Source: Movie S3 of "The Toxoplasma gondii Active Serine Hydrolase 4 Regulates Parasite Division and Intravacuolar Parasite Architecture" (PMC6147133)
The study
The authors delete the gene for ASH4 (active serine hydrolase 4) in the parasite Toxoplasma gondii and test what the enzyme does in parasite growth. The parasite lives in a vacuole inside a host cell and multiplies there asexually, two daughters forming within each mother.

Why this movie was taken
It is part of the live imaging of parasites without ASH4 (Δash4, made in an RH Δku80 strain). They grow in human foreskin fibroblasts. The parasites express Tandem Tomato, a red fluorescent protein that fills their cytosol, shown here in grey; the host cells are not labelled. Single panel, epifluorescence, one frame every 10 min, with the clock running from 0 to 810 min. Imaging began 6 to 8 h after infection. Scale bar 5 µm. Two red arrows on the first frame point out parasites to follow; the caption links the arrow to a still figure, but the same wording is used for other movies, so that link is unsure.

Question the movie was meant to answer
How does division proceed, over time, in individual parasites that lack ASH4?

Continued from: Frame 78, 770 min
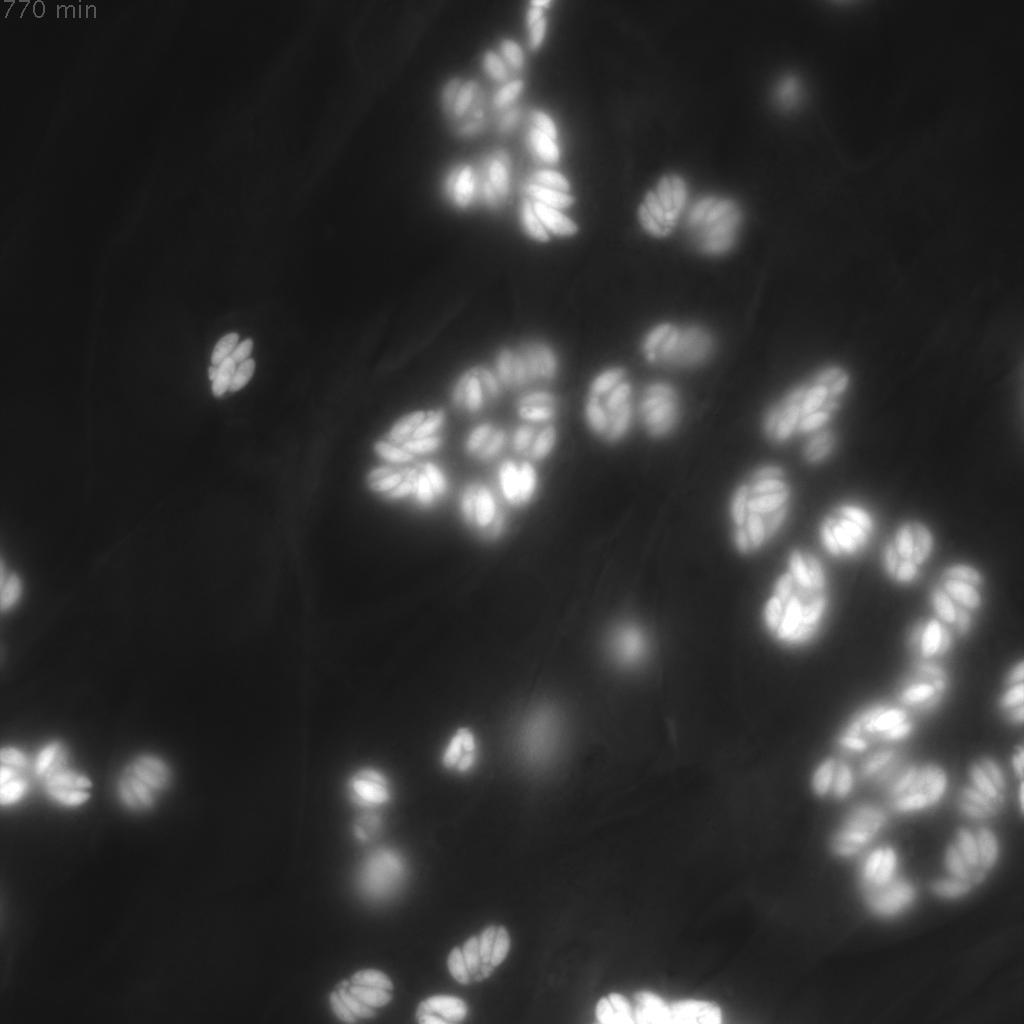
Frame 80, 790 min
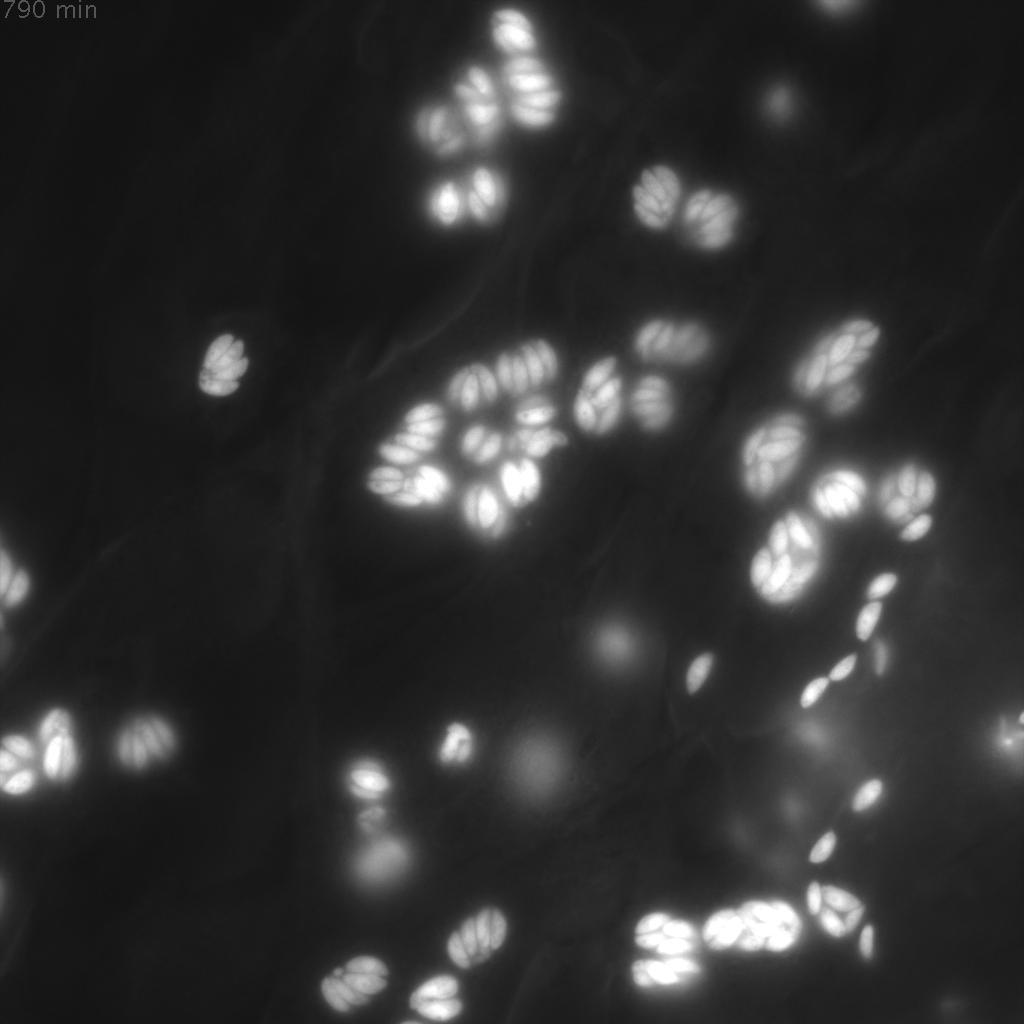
Parasites lacking ASH4 have very probably begun to egress. The right-hand row is still a chain of packed vacuoles at 780 min, but by 790 min nearly all of it is gone, leaving separate slender parasites strung out where it lay and one farther off. Most of the missing parasites are not seen, so some probably glided or floated out of focus. So many vacuoles emptying within 10 min suggests a shared host cell that ruptured. In other studies, such lysis drops external potassium and raises parasite calcium, triggering motility; passive release by a dying or detaching host remains possible. Families this small would be early for natural egress.

The singles show that at least some mutant daughters separate fully. Two still touch end to end, and a small group below remains together. The neighbouring eights stay intact, probably in another host cell. In the large cluster, one pair turns jagged, probably budding; the upper arrowed parasite remains lobed.

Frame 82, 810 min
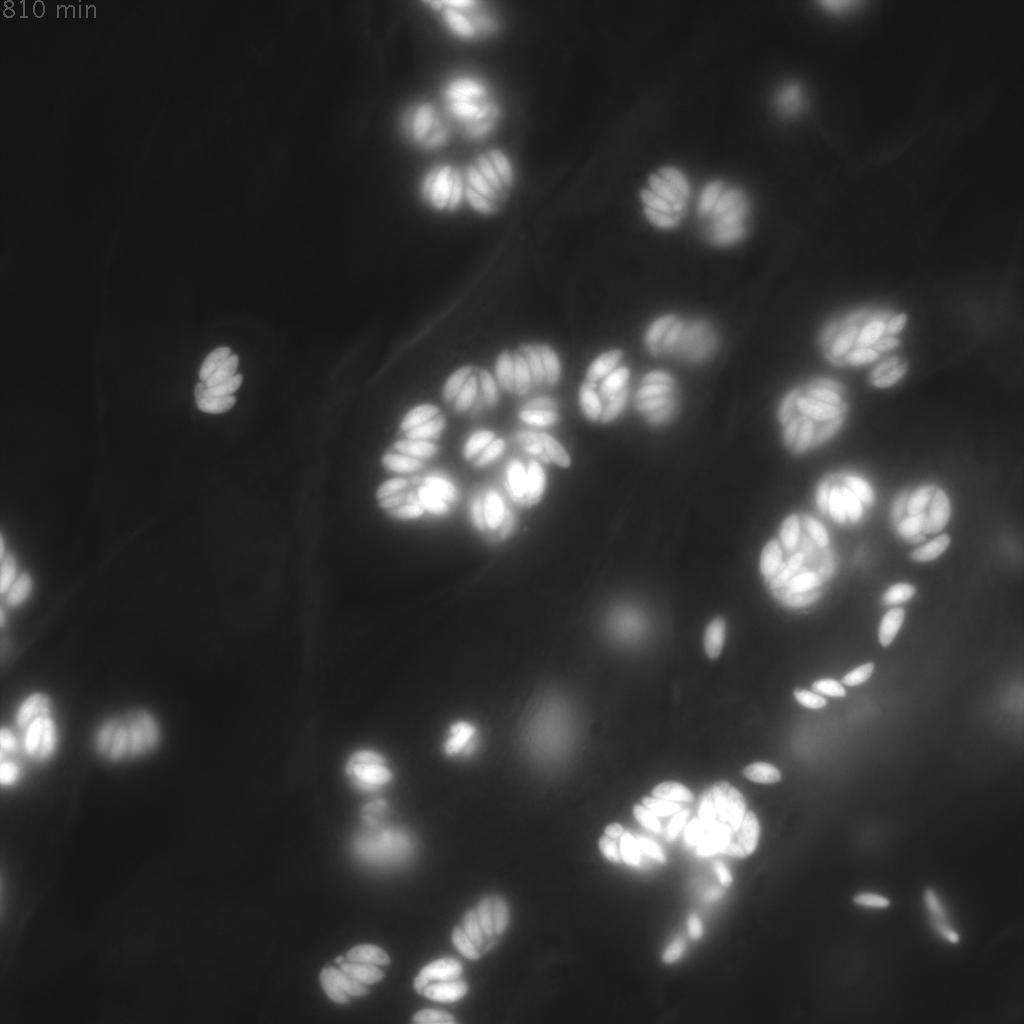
Egress without ASH4 goes on: the small family left at the lower end of the dispersing row fans out by 800 min and is no longer a group by 810 min, with several parasites trailing below the bright vacuoles. Free parasites change position within 10 min and two reach the lower right, which fits gliding, though drift is possible. Others barely move relative to the neighbouring eights, so they have probably attached to or invaded a new host; entry itself is not resolved.

The bright vacuoles beside them jump by roughly two parasite lengths and bunch together, probably because the failing host cell retracts. In the large cluster, the jagged pair smooths and a slim tip projects, probably emerged daughters settling. In the uppermost group, a family that had already reached four by about 570 min turns so that its members show again, which is rotation rather than a new division.

The upper arrowed parasite ends still lobed. Overall, most mutants here complete repeated rounds and some separate, but without controls in this movie, subtler defects cannot be judged.

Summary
Tachyzoites lacking ASH4 multiply inside fibroblast vacuoles by making two daughters within each mother, then growing before the next round. Emergence is quick, about 20-40 min, and turns smooth parasites jagged before the daughters align. Early mothers became pairs by 60-110 min, and pairs reached four from about 220 min until after 700 min. The two oldest mid-field families emerged as fours from 250-280 min and began to release eights at 630-640 min; a large-cluster family did so at about 320 and 720 min, so a round took about 6-6.5 h. Sisters usually divided almost together, probably through a shared basal cytoplasmic link, while neighbouring vacuoles kept different timing. Families settled into rows, fans or ovals rather than clear rosettes. The arrowed parasites stayed lobed without clearly multiplying. The upper one kept brightening with its neighbours but shrank by about a third; the lower one hardly brightened between about 160 and 480 min, a dim body with a bright cap. Between 780 and 810 min the right-hand row dispersed into single parasites, probably by egress or host-cell failure.

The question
The movie answers partly. Most Δash4 parasites whose fate can be followed complete repeated divisions: rows of four at 440 min, more fours at 610 min and eights at 730 min show this. ASH4 is therefore not strictly needed for budding, emergence or continued cycling. In the companion wild-type recording, one followed family also took about 6.5 h from four to eight, and a neighbour formed a staggered row of four, so neither round length nor rows of four mark the mutant on this evidence. Other features may be irregular: the upper arrowed parasite stays three-lobed throughout, several pairs carry beads (440 min), and eights form opposed fans (730-750 min). Singles at 810 min show that some parasites do separate. Without counts against wild type, or markers for daughter buds and the residual body, the movie cannot show whether ASH4 loss causes these irregularities, or which step fails.

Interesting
Cytosol-filled beads appear on several pairs, often at one end of the seam, then shrink or vanish, sometimes as daughters emerge. They may be swollen residual bodies or displaced maternal cytoplasm. Their appearance is certain, their identity is not. Imaging a daughter-scaffold marker and a plasma-membrane marker, in wild type and complemented parasites, would test this.

At least one eight forms two opposed fans, and splayed sisters may still divide together. In other work, RH parasites in one vacuole exchange cytosol, and losing that link desynchronizes division (PMC5477499). Sisters here may converge on more than one residual body, or on a misplaced one, yet remain connected. I am moderately confident of the packing and weakly of the cause. Three-dimensional imaging and photobleaching one sister's Tandem Tomato would test number, position and continuity.

The upper arrowed parasite stays three-lobed for over 13 h while neighbours divide. It may have failed separation, made an extra daughter or lost viability. Persistence is clear, cause unknown. Nuclear, scaffold and viability markers, with frequencies counted against wild type, would distinguish these.

The right-hand vacuoles emptied together within 10 min. In another recording of Δash4 parasites, a cluster of many vacuoles also scattered in one such step, at 760-770 min, which fits rupture of a shared host cell. Labelling host membranes and parasite calcium would separate active egress from passive release.

